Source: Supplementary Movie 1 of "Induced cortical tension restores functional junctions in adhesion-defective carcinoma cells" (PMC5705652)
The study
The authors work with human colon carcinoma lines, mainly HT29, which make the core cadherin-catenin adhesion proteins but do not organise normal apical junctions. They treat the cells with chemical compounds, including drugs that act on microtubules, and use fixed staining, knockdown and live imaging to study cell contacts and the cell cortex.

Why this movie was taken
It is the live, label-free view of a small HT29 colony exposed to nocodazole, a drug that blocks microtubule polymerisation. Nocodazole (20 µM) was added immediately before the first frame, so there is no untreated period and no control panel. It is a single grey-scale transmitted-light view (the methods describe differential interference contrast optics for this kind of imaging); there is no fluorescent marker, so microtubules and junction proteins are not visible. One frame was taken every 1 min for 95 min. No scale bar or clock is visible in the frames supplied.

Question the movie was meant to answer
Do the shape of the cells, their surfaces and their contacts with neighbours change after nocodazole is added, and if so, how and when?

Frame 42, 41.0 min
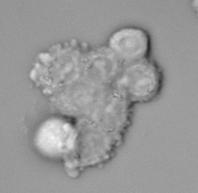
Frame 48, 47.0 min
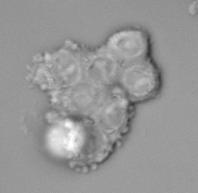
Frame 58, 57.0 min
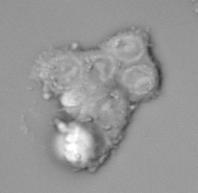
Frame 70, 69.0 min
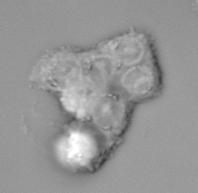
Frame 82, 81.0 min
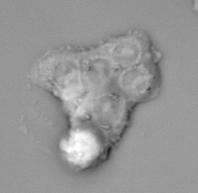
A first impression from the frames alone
A rough-to-smooth boundary sweeps across the round cell over about half an hour. Seen: at 40-42 min only the face toward the lowest cell is rough and bright. By 47-48 min a bright ridge lies across the middle, at 53-56 min it is slanted or S-shaped, by 61-69 min only a small smooth cap remains on the free side, and by 75 min the whole surface looks rough. The sequence is directional and slow compared with the turnover of single blebs. Inference: it could be a cortical contractile front starting at the contact, a rolling cell carrying one rough patch round, or membrane from the lowest cell advancing over it like a cup. The notes mention a roughened face but not the travelling boundary.

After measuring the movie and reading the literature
Round cell slides past a nearly fixed line
In one cell of one colony, the rough line that seems to sweep across a round cell after a microtubule-blocking drug stays nearly still while the cell slides past it, and it may be the neighbour's edge partly covering the cell.

What is missing comes first: there is no membrane label, depth or ROCK inhibition for this event, so its cause is untested. It is seen in 1 of 8 cells of one colony.

The first reader saw a rough-to-smooth border sweep over the bright round cell. The border is real; the sweep is mostly relative motion. From about 40 min a bright, blebbing line separates a smooth free cap from the contact side. The cap takes 0.70 of the cell width at frames 40-43, about half at 48-55, 0.30 at 60-65 and 0.18 at 86-95, and it never disappears. In the image frame the line shifts from x=60 to about 67 and stays there, while the cell moves about 25 px into the colony. The cap thus shortens by about 18 px because the cell passes the line; the line's own small shift is in the opposite direction to the claimed sweep. The detector is noisy and threshold-dependent before frame 48. Debris and neighbour texture rule out stage drift and gross defocus.

Who owns the line is less certain than I first wrote. For a neighbour's rim: the line meets the lowest cell's blebbing margin by eye, one dark spot on the contact half stays put while the outline moves about 11 px, and at frames 72-84 contact windows hardly move (median 1 px, n=16). Against: in a wider grid at frames 47-56, cap and contact windows moved alike (medians 4 and 3.5 px), and again at 48-60 (5 and 4.5 px). Early cap granules also lagged the cell edge (+7 to +9 against +12 px). I therefore put a neighbour's rim at about 50%, contact-zone folding of the cell's own cortex at 27%, and a cortical front, rolling or bleb and height artefacts at 7-8% each.

Movie 2 holds one similar round cell, incorporated at 25-60 min in nocodazole, against three that stay outside; no border is resolved there.

Fig. 1e shows this cell without comment, and the text ascribes surface blebbing to Rho activation. Figs 2, 5 and 6 show RhoA rise, myosin condensation and cortical retraction, not engulfment. Nocodazole for 24 h already raises cell-in-cell formation in adherent epithelial cells, linked to mitotic arrest (PMC5505699). What remains new is only an early, incomplete case in one HT29 cell.

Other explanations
Folding or blebbing of the round cell's own cortex at the contact (about 27%). For: the rough zone starts at the contact, blebbing is general, and cap and contact textures move alike over frames 47-60. Against: the line stays near one place while the cell passes.

Cortical contractile front (about 8%). For: in the cell's own frame the border does cross it. Against: it is nearly fixed in the image frame and stalls with a cap left. Not excluded: no myosin label.

Rolling (about 7%). For: cap granules moved +7 to +9 px while the edge moved about +12 over frames 36-45, so motion is not pure translation, and late cap windows overshoot the edge. Against: early granules lag the edge, whereas forward rolling should carry upper-surface marks ahead; the cap stays on the free side.

Unordered blebs, tilt or a height change (about 8%). For: noisy detector, rising brightness. Against: ordered overall decline; debris and neighbours steady.

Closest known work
Nearest, PMC5505699 (Durgan 2017, opened, passages): nocodazole, taxol or STLC for 24 h raise adherent cell-in-cell formation in 16HBE cells, linked to mitotic arrest; colorectal HCT116 cells do it under basal conditions. Same: rounded cell and adherent neighbour. Differs: full internalisation there; here partial overlap within an hour, mitotic state unknown. Left as new: only the early, incomplete timing in HT29, in one cell.

PMC4091095 (Purvanov 2014, opened, passages): the invading cell blebs and builds a rear actin structure, in suspension. Differs: here the free cap is smooth, which does not fit that pattern.

PMC5705652 (source, opened, passages): blebbing and cortical contraction, no engulfment.

PMC7026421 (search listing only, checks, not opened): Rho-ROCK in entosis.

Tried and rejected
Grid tracking to show that the contact side is stationary failed at frames 47-60 and supports it only at frames 72-84; at frames 58-70 the edge moved only 0-2 px, so it cannot discriminate (cap median 2.5, n=6; contact 0.5, n=12). Circle fitting failed after frame 60 and whole-field drift correlation failed; replaced in checks. A moving window lost lock after frame 45. A late ring mark, frames 64-95, does not discriminate. The tracker recovered a synthetic 2 px/frame shift at correlation 0.99, but that control is easier than real blebbing texture.

